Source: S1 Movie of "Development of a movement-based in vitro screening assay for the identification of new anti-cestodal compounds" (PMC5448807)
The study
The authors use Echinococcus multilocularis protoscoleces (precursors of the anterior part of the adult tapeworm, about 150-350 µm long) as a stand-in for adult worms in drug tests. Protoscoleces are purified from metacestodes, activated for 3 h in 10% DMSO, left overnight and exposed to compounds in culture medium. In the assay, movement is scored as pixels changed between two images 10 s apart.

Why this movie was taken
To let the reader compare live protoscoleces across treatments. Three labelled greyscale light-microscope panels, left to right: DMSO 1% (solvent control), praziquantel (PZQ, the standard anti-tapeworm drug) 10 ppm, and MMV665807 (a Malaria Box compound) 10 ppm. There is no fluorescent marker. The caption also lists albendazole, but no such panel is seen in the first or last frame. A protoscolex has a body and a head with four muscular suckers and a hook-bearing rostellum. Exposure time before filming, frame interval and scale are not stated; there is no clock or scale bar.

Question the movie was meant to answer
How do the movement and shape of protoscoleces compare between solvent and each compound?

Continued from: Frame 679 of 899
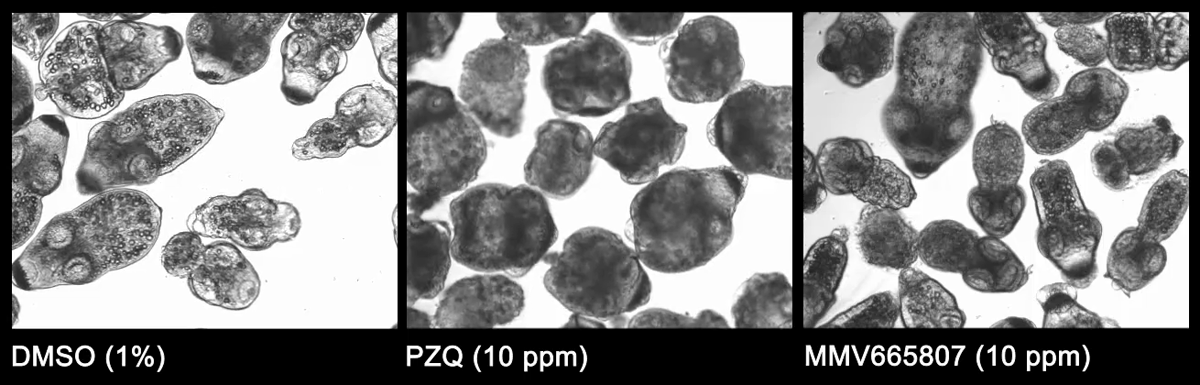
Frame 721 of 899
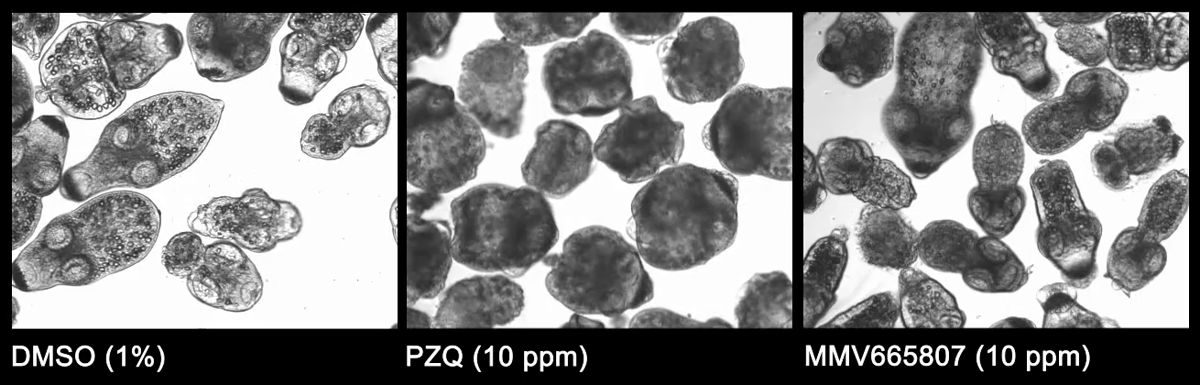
The main solvent-treated larva completes another head stroke, with its hind body again acting as a reservoir for soft parenchyma. The hind body first slims and the head lengthens. The head then bunches abruptly into a dark, rounded mass that hides the sucker openings, probably because longitudinal head muscle shortens as parenchyma moves forward. It re-extends more gradually: the suckers reappear one after the other and are carried back, the front narrows into a neck, and the hind body refills and broadens, as expected if circular head muscle squeezes parenchyma rearward. The hook-bearing band ends on a rounded knob, probably the muscular rostellum bulging beyond the neck. The small waisted larva holds its tapered tail, then pulls it into a short, rounded knob.

In praziquantel, the large rounded larva holds its snout at first, then draws most of it back and is nearly round. The compact larva pushes out its dark rostellar band a third time, with the pale zone behind it, and starts to retract. Both heads still cycle without whole-body lengthening. MMV665807 larvae remain motionless.

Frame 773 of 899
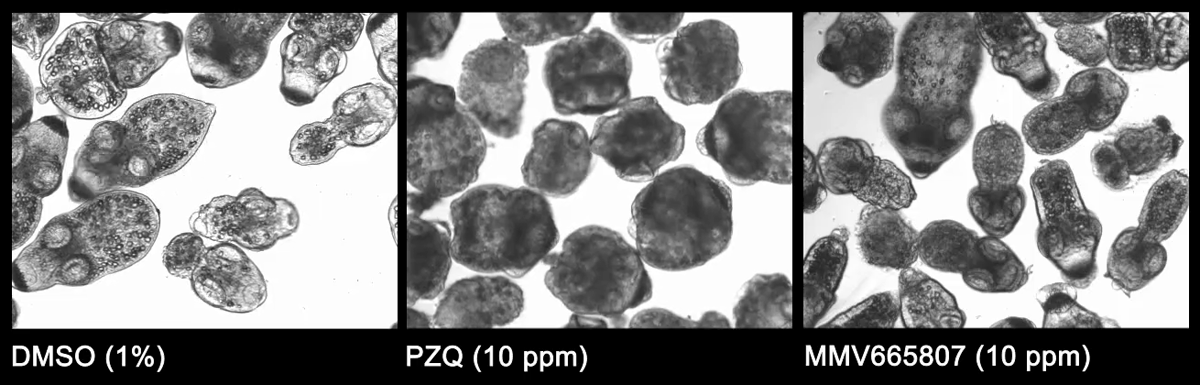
The main solvent-treated larva runs another shape cycle, with its hind body first giving up volume and then refilling. The head thickens early while the hind body briefly shortens and broadens. The whole larva then slims into a spindle whose posterior tip reaches a neighbour. Next the head swells quickly into a rounded mass crossed by fine streaks, possibly muscle fibres, while the narrowed hind body pulls back and its tegument wrinkles. Hind circular muscle has probably squeezed parenchyma forward before longitudinal muscle shortens the body. The hind body then refills, its calcareous corpuscles spread apart, and sucker cups bulge from the bunched head as the rostellum bends toward the large larva below, suggesting one-sided contraction. The small waisted larva stretches its rounded knob into a longer tail behind a narrow waist.

In praziquantel, the lobed larva draws out a corner and another compact larva's margin becomes more scalloped, again local activity without whole-body extension. MMV665807 larvae remain motionless.

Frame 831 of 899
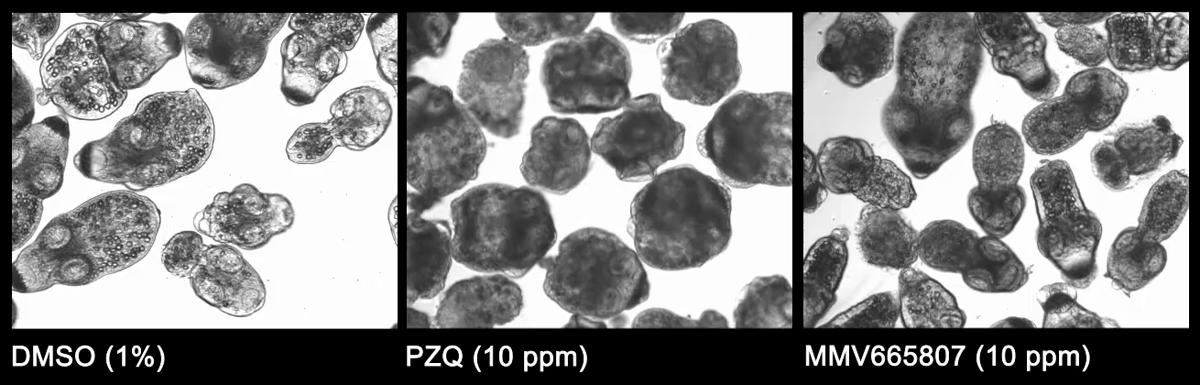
The main solvent-treated larva unbends its rostellum and runs another probing stroke, with head and hind body trading volume. The bent tip first swings back into line, suggesting that one-sided contraction relaxes or is balanced by the opposite side. The head then shortens into a broad cone against its neighbour, before the hind body slims and its posterior tip reaches the larva above. Next the front narrows into a neck while the hind body quickly broadens and rounds up, spreading the calcareous corpuscles, probably as circular head muscle squeezes parenchyma rearward. Finally the tip withdraws. A pale dome behind the hook band, probably the muscular rostellar bulb, reappears between phases. The small waisted larva shortens its tail into an oval knob, and another small larva bunches into a lobed shape.

In praziquantel, one compact larva's sucker outlines become clearer and the large rounded larva's margin more uneven, but no body lengthens. MMV665807 larvae remain motionless.

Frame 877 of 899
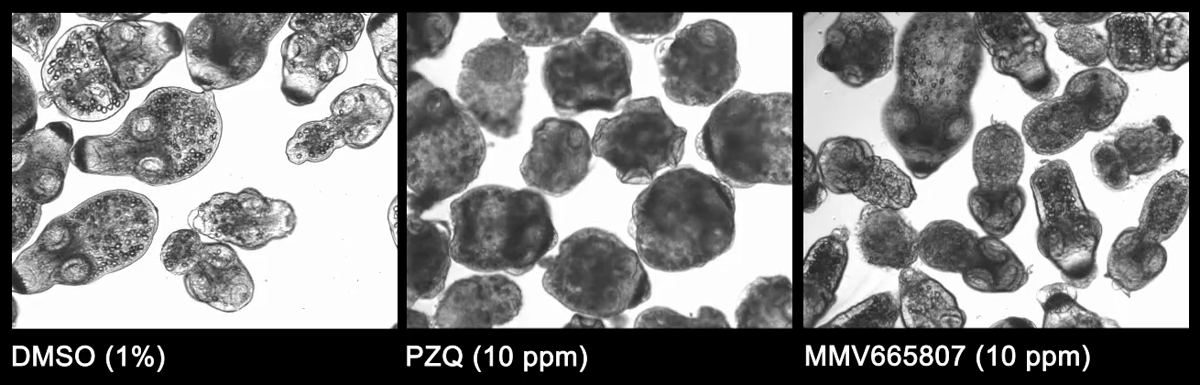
The main solvent-treated larva probes twice in quick succession, with its head doing nearly all the work. Its front narrows into a neck that presses on the neighbour and holds briefly, collapses into a broad cone, then stretches again as the suckers are carried back and apart. The hind body stays broad and its calcareous corpuscles keep nearly the same spread. The head can therefore trade length for width mostly within its own volume, so the hind reservoir invoked earlier is not needed for every stroke. The lower sucker blurs as the head bunches and reopens as it extends, probably by cup contraction plus slight rolling. The small waisted larva stretches its oval knob into a narrower tail, and the lobed one lengthens, while the large larva below pauses.

In praziquantel, two compact larvae become more scalloped and one loses its dark transverse band, local head or margin activity without whole-body lengthening. MMV665807 larvae remain motionless.

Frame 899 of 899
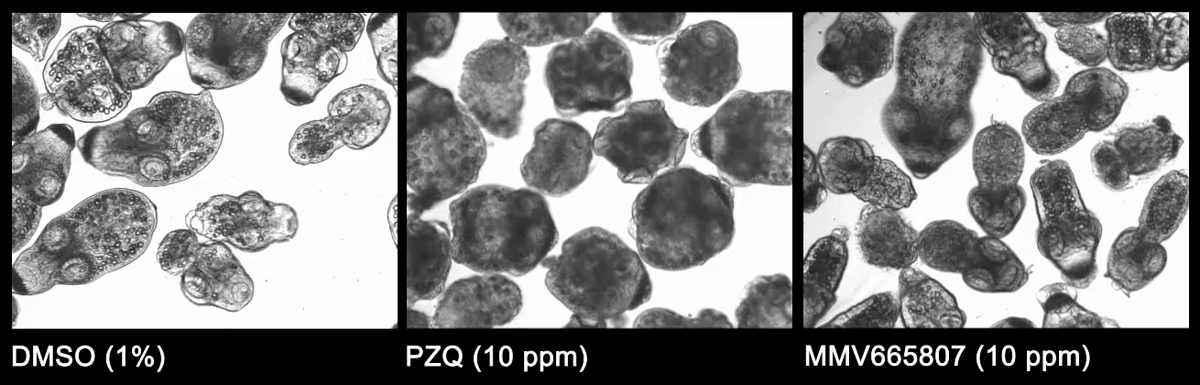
The main solvent-treated larva ends as it began, still cycling its head. Its neck thickens gradually while the tip stays near the neighbour, then the head shortens late and more quickly into a broad cone, drawing the hook band back as a dark mass gathers between the suckers. Longitudinal head muscle is probably bunching, while the hind body stays broad, again showing a head stroke that needs little exchange of volume. The suckers change in opposite directions: one narrows from round to a slanted slit as its partner goes from oval to round. This supports separate cup muscles, though slight rolling could contribute. The large larva below stays paused.

Praziquantel larvae show only slight margin changes and MMV665807 larvae none. Across the movie, the most active solvent larvae reshape the whole body, while some neighbours hardly move. Praziquantel larvae stay rounded with reversible head movements, fitting raised muscle tone, and MMV665807 larvae stay mostly extended and motionless. The frayed tegument on several of those hints at damage beyond paralysis, but only a recovery or viability test could settle it.

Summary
A protoscolex moves by playing circular against longitudinal muscle around soft, nearly incompressible parenchyma; suckers and rostellum have their own muscles (PMC3658878). Times are frame numbers because the frame interval is unknown.

In solvent, the main larva was slender at frame 1, contracted into a broad sac by 71, then re-extended by 127. It probed with its head while its body stayed broad (233) and lengthened head and body together (by 397). It also shifted tissue between an enlarged head and a narrow hind body (603-679), and was still cycling its head at 899. Neighbours moved at very different rates: two small ones reshaped often, the large one below only crept, and others hardly moved.

In praziquantel, larvae were compact from the start, probably through sustained muscle tone, and several carried a blistered tegument. Some heads still partly everted and withdrew. A compact larva pushed out its hook crown three times (about 167-207, 397-447 and 695), and the large rounded larva formed a snout twice (373 and 679), drawing most of it back by 397 and 721.

In MMV665807, larvae kept waisted, often extended shapes with everted heads and showed no movement beyond image noise. Several had a shaggy or loosened tegument throughout.

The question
The movie answers the comparison clearly for the larvae shown. Between images two frames apart, about 6% of pixels changed clearly in solvent, 0.7% in praziquantel and less than 0.01% in MMV665807. Solvent larvae change whole-body shape repeatedly (1, 233, 447, 679, 899), though unevenly, and the most active few supply much of the movement. Praziquantel larvae stay rounded and move locally, most clearly at the head (compare 1 with 679, then 899). Taken singly, their outlines shift about as far as those of the quieter solvent larvae, so what is lost is mainly the large whole-body stroke. MMV665807 larvae keep nearly identical shapes throughout. Shape and movement therefore separate the two compounds.

The movie only partly supports a drug effect in general: it has one field per treatment, no pre-treatment view and unknown exposure time. Other work agrees: praziquantel caused sustained contraction of these protoscoleces (PMC10641913), and MMV665807 was active in a protoscolex motility test (PMC10431624). The movie cannot show mechanism, distinguish paralysis from death, or assess albendazole, which has no panel.

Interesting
1. Solvent larvae run head and hind body separately or together (233, 397, 877). This may mean regional motor circuits with flexible coupling. I am fairly sure of the movement, less of nervous control, since displaced parenchyma also couples the regions. Tracking both regions while blocking neurotransmission, or cutting larvae at the waist, would test it.

2. Praziquantel larvae repeat partial eversions (about 190, 373, 421, 679, 695) without whole-body lengthening. Head muscle may be less sensitive, or body tone may limit the stroke. I am confident of the reversals, moderately of the eversion, because rolling could contribute. Dose series with calcium imaging and muscle staining would help.

3. MMV665807 larvae stop without rounding up, unlike praziquantel larvae. Energy failure is a guess, helped by the finding that the related salicylanilide niclosamide ethanolamine uncouples mitochondria in this parasite's cells (PMC13552948). The frayed tegument makes death plausible, though a few control larvae also have blebs; blocked nerve signalling would also fit. I am confident of the stillness, unsure of its cause. ATP and mitochondrial potential measurements, viability staining, washout, and adding praziquantel to see whether the muscle can still contract would separate these.

